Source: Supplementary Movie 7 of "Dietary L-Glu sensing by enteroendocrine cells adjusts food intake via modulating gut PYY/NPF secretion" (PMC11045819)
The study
The authors ask how enteroendocrine cells of mated female flies sense dietary amino acids, how calcium signalling relates to their hormone release, and how this bears on feeding.

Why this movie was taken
It belongs to a set comparing control guts with guts in which a calcium-handling gene is knocked down. Here the gene is PMCA, a plasma-membrane pump that moves calcium out of the cell. The tap1.3-B-Gal4 driver expresses PMCA RNAi and the calcium sensor GCaMP6f (green, brighter when cytosolic calcium rises) in a subset of midgut enteroendocrine cells. Flies were 3-5 days old and raised on cornmeal food; the gut was dissected and embedded in gelatin-based imaging gel. Single panel, one confocal plane, acquired every second for about 10 min at 25 °C; clock at lower left, scale bar 20 µm. The labels do not identify individual structures in the field.

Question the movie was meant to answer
How does cytosolic calcium in these cells behave over time when PMCA is knocked down?

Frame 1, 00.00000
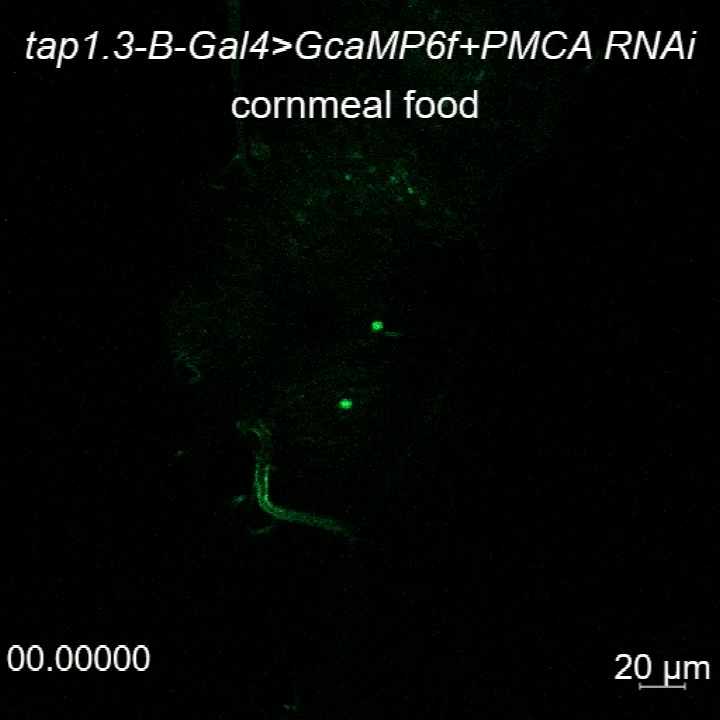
Enteroendocrine cells sit scattered among the absorptive enterocytes of the fly midgut, sense gut contents and release peptide hormones from dense-core vesicles. In endocrine cells generally, cytosolic calcium enters from outside or from the ER and triggers vesicle fusion; PMCA then exports it, while SERCA returns it to the ER and sodium-calcium exchangers may share the load. Here the driver expresses PMCA RNAi and GCaMP6f in the same cells, so the movie asks what calcium does when one exit route is weakened: it could stay high, recover slowly after each rise, oscillate, or remain near normal if other pumps compensate.

At the start, two compact bodies about 4–5 µm across stand out against the dim gut. They are probably enteroendocrine cells, or the parts of them cut by this single confocal plane, with enough calcium-bound sensor to be bright. One frame cannot say whether this is a sustained level or one moment of a transient, and brightness also depends on how much sensor each cell makes. The branched tube with brighter walls is most likely a trachea supplying the gut with air, its cuticle autofluorescent. The small dim puncta further along the gut may be granules in enterocytes or weakly labelled cells, and cannot be assigned yet.

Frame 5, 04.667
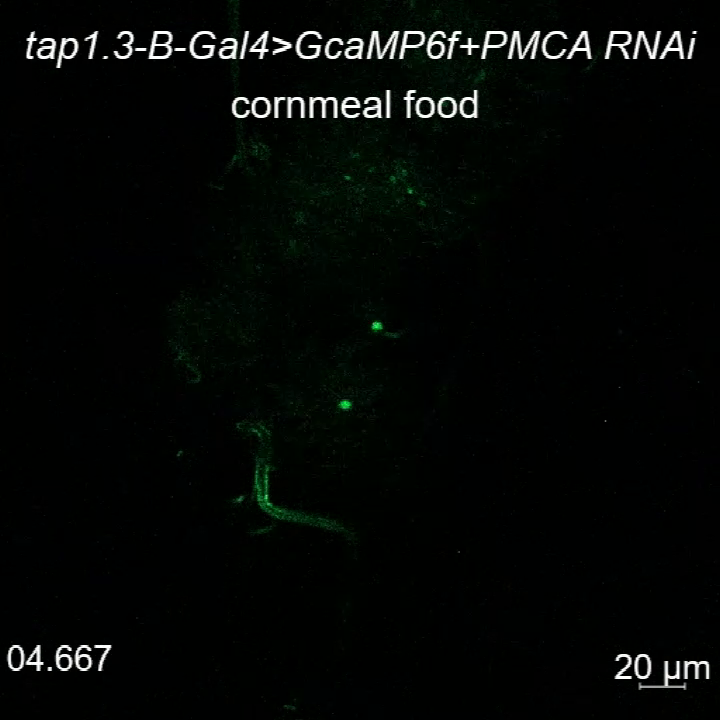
Cytosolic calcium in the two bright bodies shows no clear change between these two consecutive images, 4.7 seconds apart: both signals are at most about 8 percent weaker, which is within flicker. GCaMP6f loses bound calcium at roughly 1–5 per second at room temperature (PMC5138832), so a brief spike would have faded almost completely by now. A raised level would fit, with entry and leak balanced against whatever export and ER uptake remain. So would the top of a slow transient lasting tens of seconds, or a cell carrying a lot of sensor at ordinary calcium. Weakened PMCA could favour the first two, but two images cannot separate them.

The probable trachea, whose cuticle does not report calcium, keeps its shape and brightness, and the cells move by only about 0.2 µm, so the tissue has stayed in focus. The fainter puncta show no flash.

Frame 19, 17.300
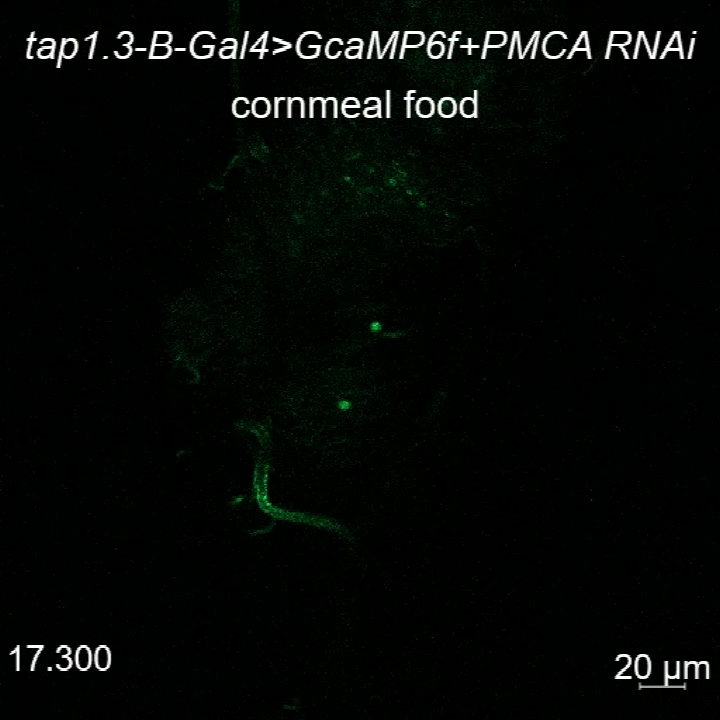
Calcium in the two probable enteroendocrine cells is probably falling: by 17.300 on the clock both have lost about 30–35 percent of their starting GCaMP6f signal, together and over several images. This is no plateau. If it is calcium, both cells began high, perhaps stirred by dissection, mounting or the start of laser scanning, and are now clearing it through SERCA, exchangers and whatever PMCA remains. The fall is far slower than the sensor itself, so either clearance is slow, as weakened PMCA could make it, or entry is tapering off.

The probable trachea and the puncta further along the gut keep their brightness over the same seconds, so a general loss of focus does not explain the drop. Fast bleaching of the sensor could, because cuticle autofluorescence need not bleach at the same rate; a later recovery to the starting level would rule that out.

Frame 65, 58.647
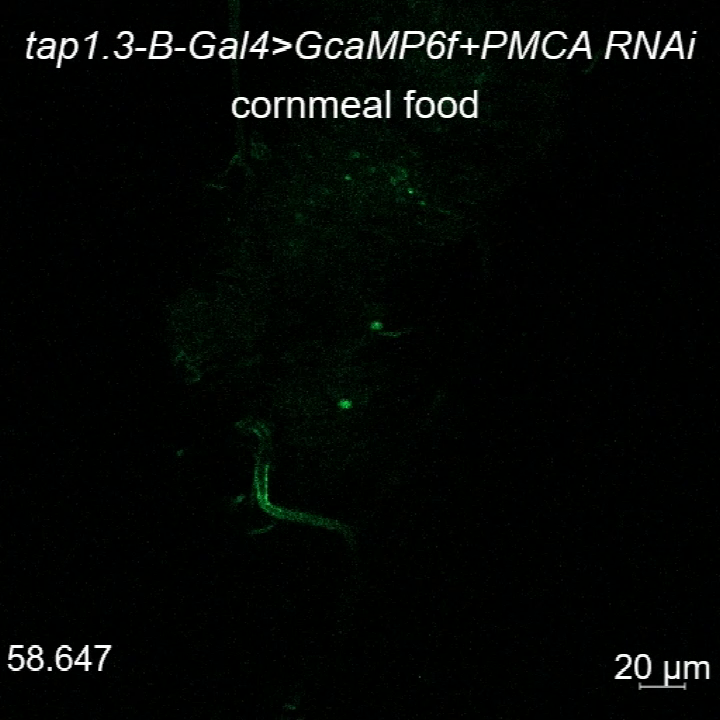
The two probable enteroendocrine cells finish a slow fall and then settle: the one further along the gut reaches about half its starting GCaMP6f signal by 35 seconds, its neighbour near the trachea about three fifths, and both then stay level until 58.647 with only flicker. If this is calcium, each cell has come down from a high starting state to a lower balance, where entry and leak match the remaining PMCA, exchangers and SERCA, which work harder the higher calcium is. The decline took about half a minute, long for GCaMP6f, so the cell and not the sensor sets the pace. Bleaching of a fast-bleaching share of the sensor would give the same curve and remains open.

The cells keep their width as they dim and the probable tracheal walls hold their brightness, so slipping out of the focal plane is a weak explanation. The puncta further along the gut flicker without a sustained flash. Images come about 4.4 seconds apart, so a briefer spike could be missed.

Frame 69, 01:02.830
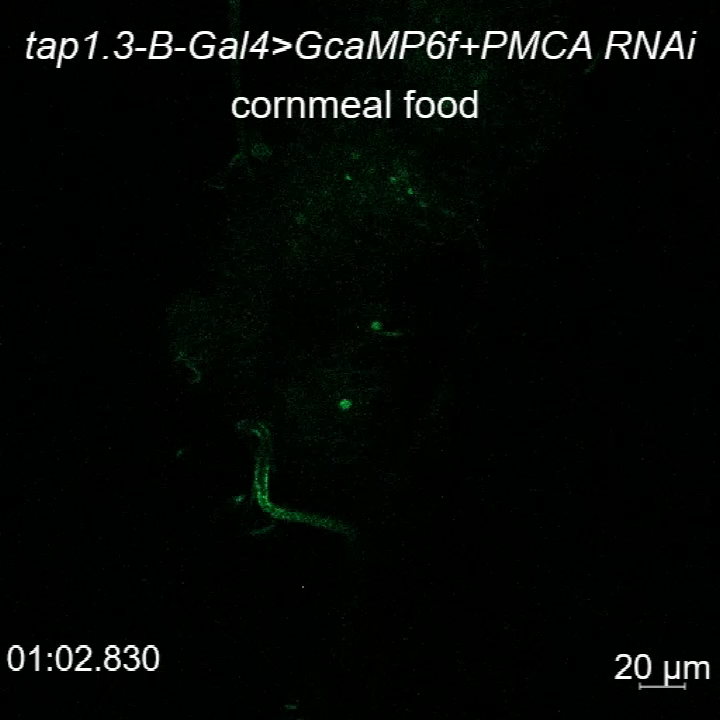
The two probable enteroendocrine cells show no new calcium event as the recording passes one minute. Both are slightly dimmer than in the previous image, the one further along the gut by about a fifth and its neighbour by less, but swings of this size recur from image to image while their average stays level. This is flicker, not clearance.

The steady signal, lower than at the start, fits calcium entry balanced by the remaining clearance, or simply the resting brightness of cells that carry a lot of sensor. It cannot show which, nor whether hormone is being released. The probable trachea and the puncta hold their brightness. With one image about every 4.4 seconds, these cells could fire and clear a brief spike unseen, so only slower rises and falls are being ruled out.

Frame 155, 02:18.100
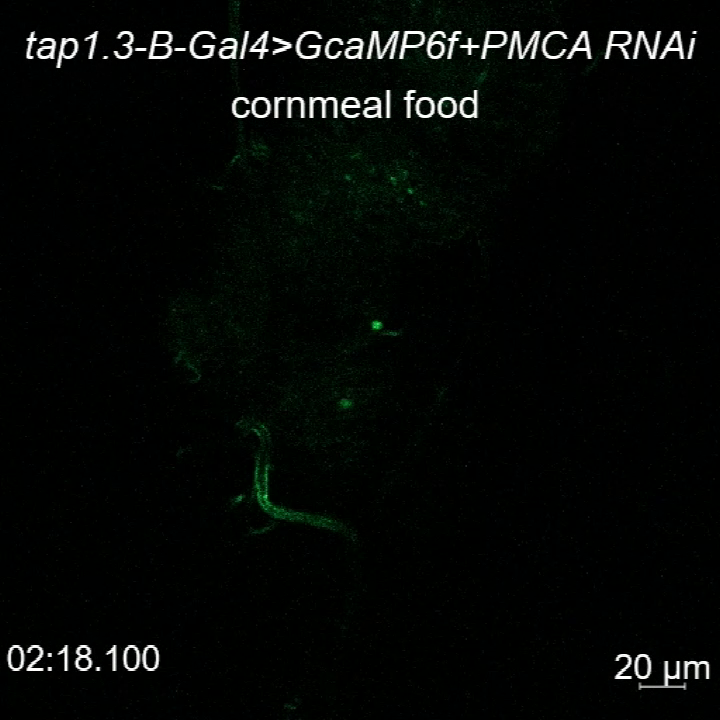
The probable enteroendocrine cell further along the gut has a slow calcium rise, if GCaMP6f is reporting faithfully: its signal doubles between about 01:28 and 02:00, back to nearly its starting level, and is just beginning to fall at 02:18. Full recovery shows that bleaching did not cause this cell's early loss. Its neighbour near the probable trachea drifts down by about 40 percent from about 01:20. One shared change in entry cannot explain opposite drifts, so each cell is probably setting its own balance of entry, ER exchange and export.

The rise is unusually gradual. In the matched control gut of this set, most flashes reach their peak within 4–9 seconds. Weak PMCA export may let calcium creep up where it would normally spike, but that is a guess.

Movement through the confocal plane is less likely than before: the rising cell keeps the same width, the thin strand beside it and the tracheal walls stay steady, and only the cells change. The puncta show no flash.

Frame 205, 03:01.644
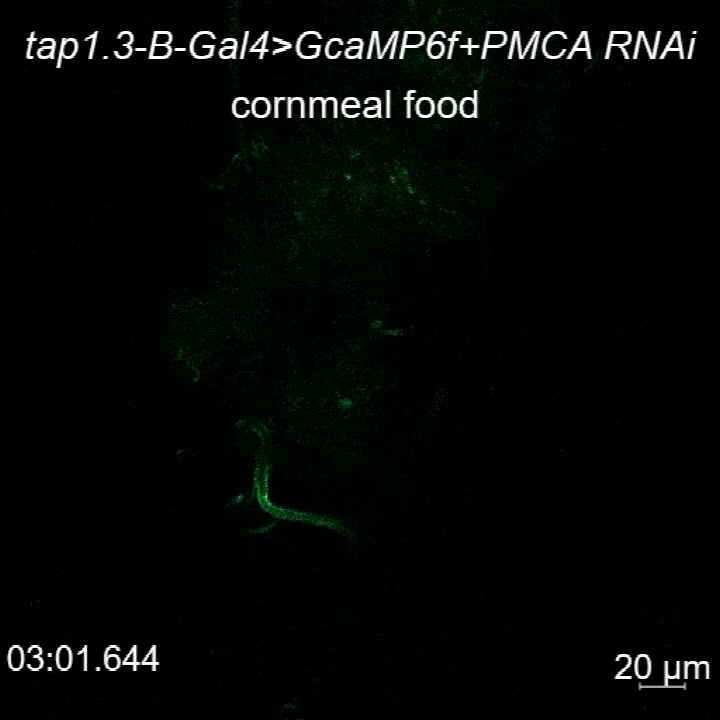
The probable enteroendocrine cell further along the gut loses most of its GCaMP6f signal over about 40 seconds, to about a fifth of its peak, reversing its earlier gradual rise. Its neighbour near the trachea continues its own slower decline and is about 30 percent dimmer than at 02:18, so both cells are now at their lowest so far. If this is calcium, the first cell has completed one slow rise and fall, above its half-way level for about 45 seconds, with the remaining pumps and exchangers overtaking entry. GCaMP6f releases calcium in about a second or less (PMC5138832), so the sensor does not set the pace. Weak PMCA export could slow the fall, and so could tapering entry; falls in the matched control gut take only 4–17 seconds.

The cell body becomes faint without becoming wider, and the thin strand beside it, a tracheole or cell process, keeps its brightness. Movement through the plane therefore looks less likely than a fall in calcium, though a sensor-independent label would be needed to exclude it.

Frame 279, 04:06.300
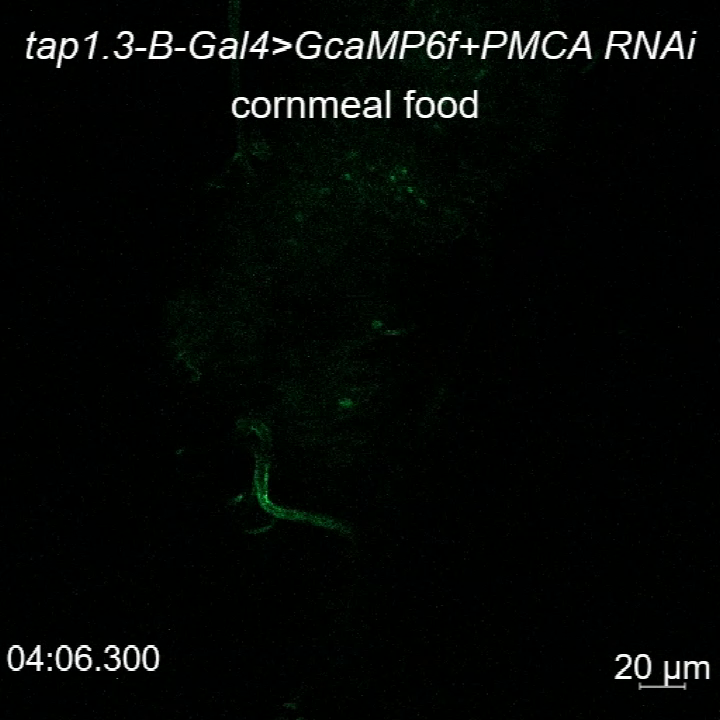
The probable enteroendocrine cell further along the gut stays dim and almost flat for the next minute, without a second rise, while its neighbour near the trachea brightens by about a third near 03:10 and then drifts back. If the earlier fall was calcium, the first cell has settled at a low balance and is not cycling with a period of a minute or less. Its remaining PMCA, exchangers and SERCA would then be enough to keep calcium down once entry eased, since RNAi usually leaves some protein behind. The neighbour's small swing is too close to flicker to call an event.

The probable trachea, the strand beside the dim cell and the far puncta hold their average brightness, so nothing suggests that the gut is sliding through the focal plane. The puncta's persistence argues against brief calcium spikes in them, and at about 2–3 µm they could be granules or small slices of cells.

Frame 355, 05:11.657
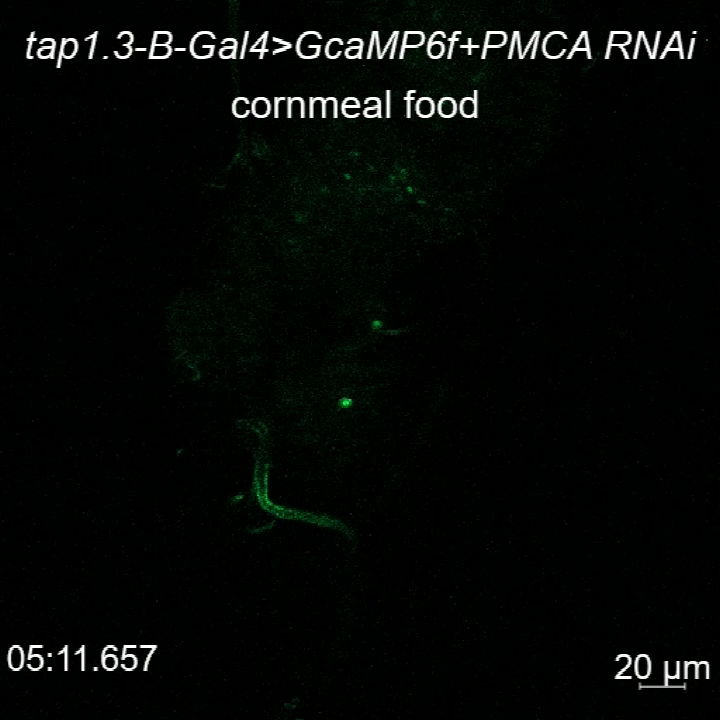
The probable enteroendocrine cell near the trachea now gives the fastest calcium rise so far: its GCaMP6f signal climbs nearly threefold between about 04:32 and 04:50, then holds a plateau until 05:11 with at most a slight decline. Calcium entry or ER release has probably outpaced clearance over about 18 seconds. Weakened PMCA would help keep calcium up, but continued entry would do the same. The sensor was clearly not saturated beforehand.

The other cell is not silent. It starts a slower climb at about 04:40 and has roughly doubled by 05:11, though from a low level. The two rises overlap, so a shared stimulus reaching cells of different sensitivity is possible, as are independent slow changes in entry. The movie does not show whether either cell releases hormone.

The cell near the trachea keeps the same width as it brightens, and the tracheal walls, far puncta and local background change little, so movement is a weak explanation. In the matched control gut most flashes peak within 4–9 seconds, so even this rise is slow.

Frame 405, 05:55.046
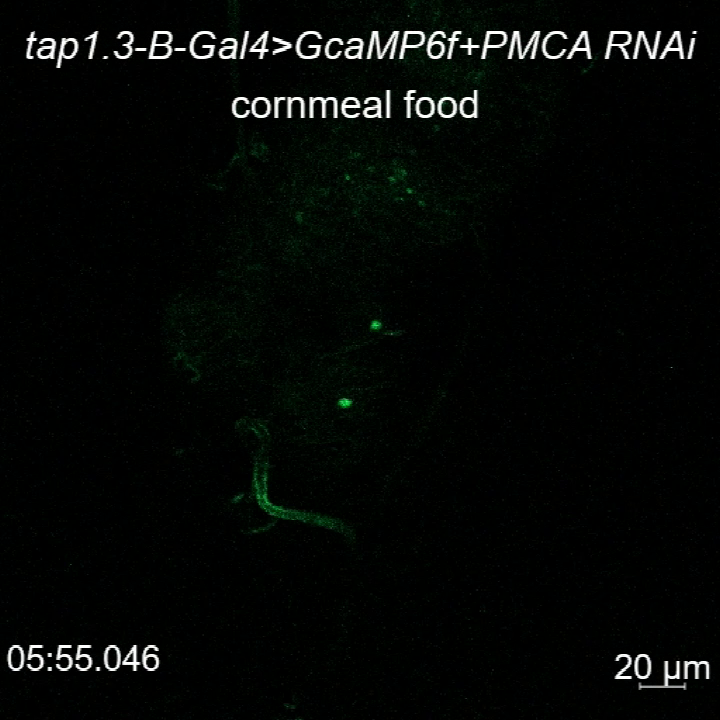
The probable enteroendocrine cell further along the gut completes its calcium rise: its GCaMP6f signal doubles from 05:11 to a peak near 05:43, again about as bright as at the start, and has slipped by about a fifth by 05:55. Its neighbour near the trachea dips briefly around 05:25 and otherwise keeps its raised signal. If both changes are calcium, the cells are now high together although their half-way points were over half a minute apart. A shared stimulus reaching cells of different sensitivity could do this, as could independent slow entry or ER release; two cells cannot decide. The sustained signal would fit export weakened by PMCA knockdown, but continued entry explains it equally well.

The brightening cell keeps the same position and width, and the thin strand beside it does not brighten with it. The faint fibre-like lines around the cells, perhaps gut muscle, do not follow their brightness either. A shift of the optical section within the gut wall is therefore possible but has little support. The far puncta persist without a matching rise.

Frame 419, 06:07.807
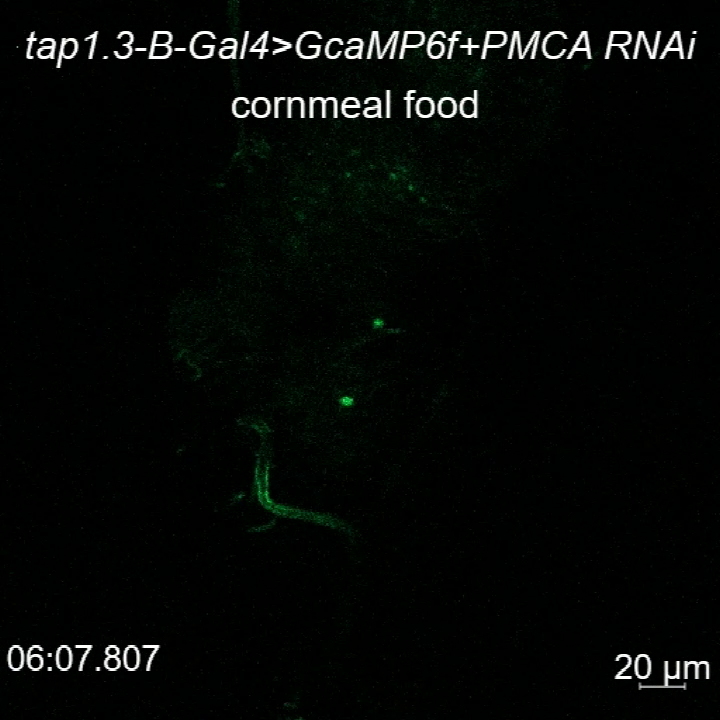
The probable enteroendocrine cell further along the gut is clearing its calcium signal: GCaMP6f brightness has declined image after image since about 05:43 and by 06:07 is about a quarter to a third below its peak. Its neighbour near the trachea stays high and level. If this is calcium, remaining PMCA, exchangers and SERCA are now overtaking entry in one cell, while entry or ER release still matches clearance in the other. Weakened PMCA export could prolong the neighbour's state, but so could continued entry.

Both cells and the trachea shift together by about 1 µm within the plane over these 13 seconds, probably a small gut movement. Following each cell through that shift leaves the decline in place, and the neighbour, carried along equally, does not dim. The movement therefore does not readily explain the fall. The far puncta vary in sharpness without a sustained flash.

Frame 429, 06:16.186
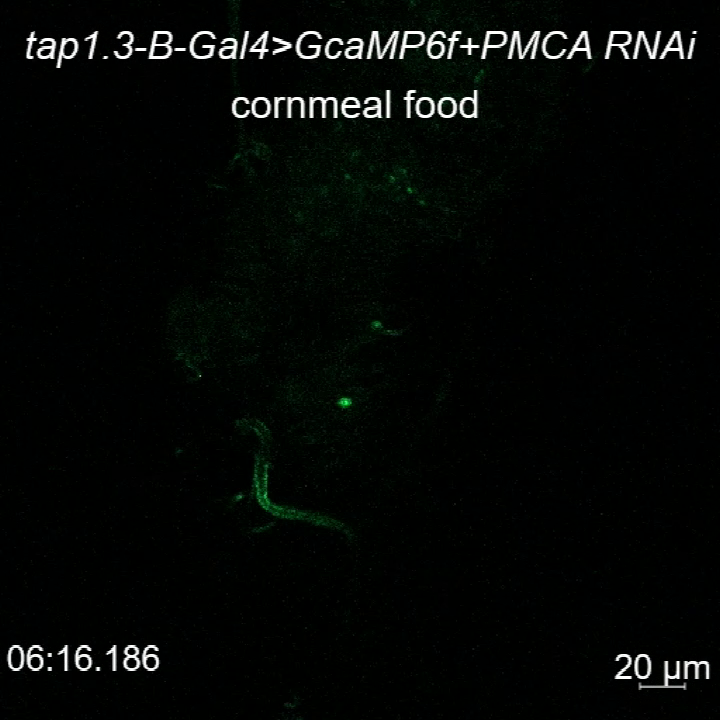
The probable enteroendocrine cell further along the gut continues its fall, losing about a third of its remaining GCaMP6f signal over 8 seconds, while its neighbour near the trachea stays bright. If this is calcium, the high phase lasted about 50 seconds before remaining PMCA, exchangers and SERCA overtook entry, so knockdown has not abolished this cell's clearance. The neighbour is still holding calcium up, which points to separate control in each cell rather than one shared signal ending.

The earlier joint shift of about 1 µm is now reversing: the cells and trachea move about half-way back, yet the dimming continues in the same direction. The cell body does not broaden as it fades, and the strand beside it persists, as it did in the first fall near 03:00. If the body were merely leaving the focal plane, the return should have restored it. The far puncta show no matching fall.

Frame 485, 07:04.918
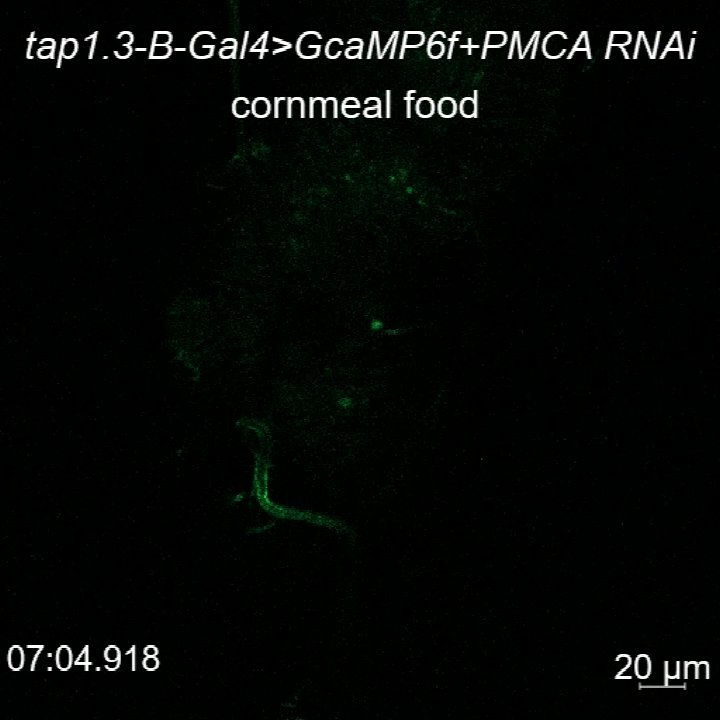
The probable enteroendocrine cell near the trachea ends its long high phase: its GCaMP6f signal begins to fall just after 06:16, is half gone by about 06:41 and reaches its earlier low level by about 07:00. If this is calcium, the high phase lasted about two minutes, and the cell can still lower calcium with knocked-down PMCA, using what pump remains, exchangers and SERCA. Its fall, about 36 seconds, is roughly twice as slow as its rise, as weak export would predict, but tapering entry would do the same.

The neighbour first completes its own fall, by about 06:22, stays low, and from about 06:45 rises again to only about half its earlier peaks at 07:04. It would be starting a weaker third rise, with no fixed period evident.

The fading cell keeps its position and width, and the tracheal walls beside it stay steady, so a local tilt through the confocal plane is possible but less likely than a change in calcium.

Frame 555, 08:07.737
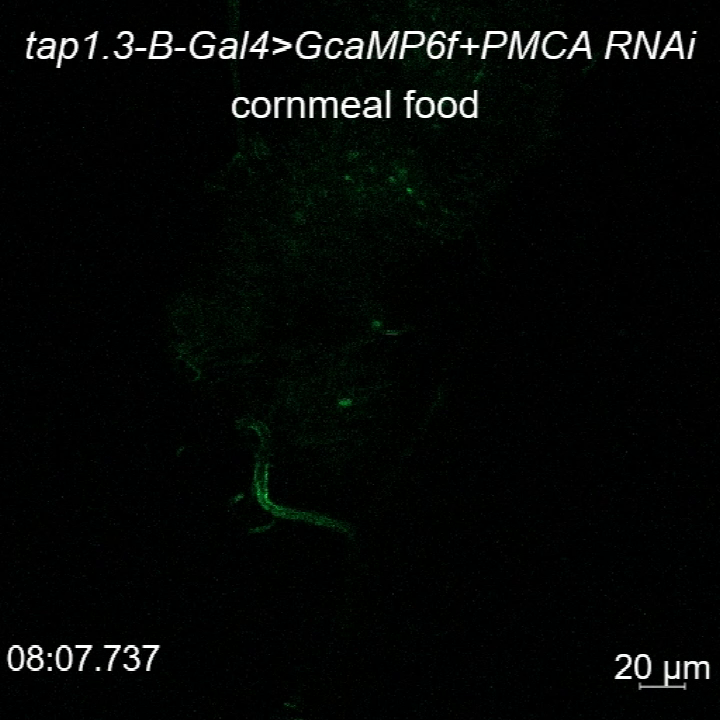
The probable enteroendocrine cell further along the gut lets its weak third calcium rise fade: after peaking near 07:06 at about half its earlier brightness, its GCaMP6f signal declines unevenly over the next minute and is nearly back to its low level at 08:07. If this is calcium, entry never strongly outpaced the remaining clearance this time, and the slow decline could reflect weakened PMCA or entry that merely tapers.

Its neighbour near the trachea stays low. It flickers up briefly near 07:46, falls back, and is a little brighter again by 08:07, but at well under half its earlier high phase. This is not a second rise of the same kind; at most its balance is creeping upward.

Neither cell changes width, and the probable tracheal walls, strand and far puncta show no matching change. The two cells are now mostly quiet together, so a see-saw between them is not supported here.

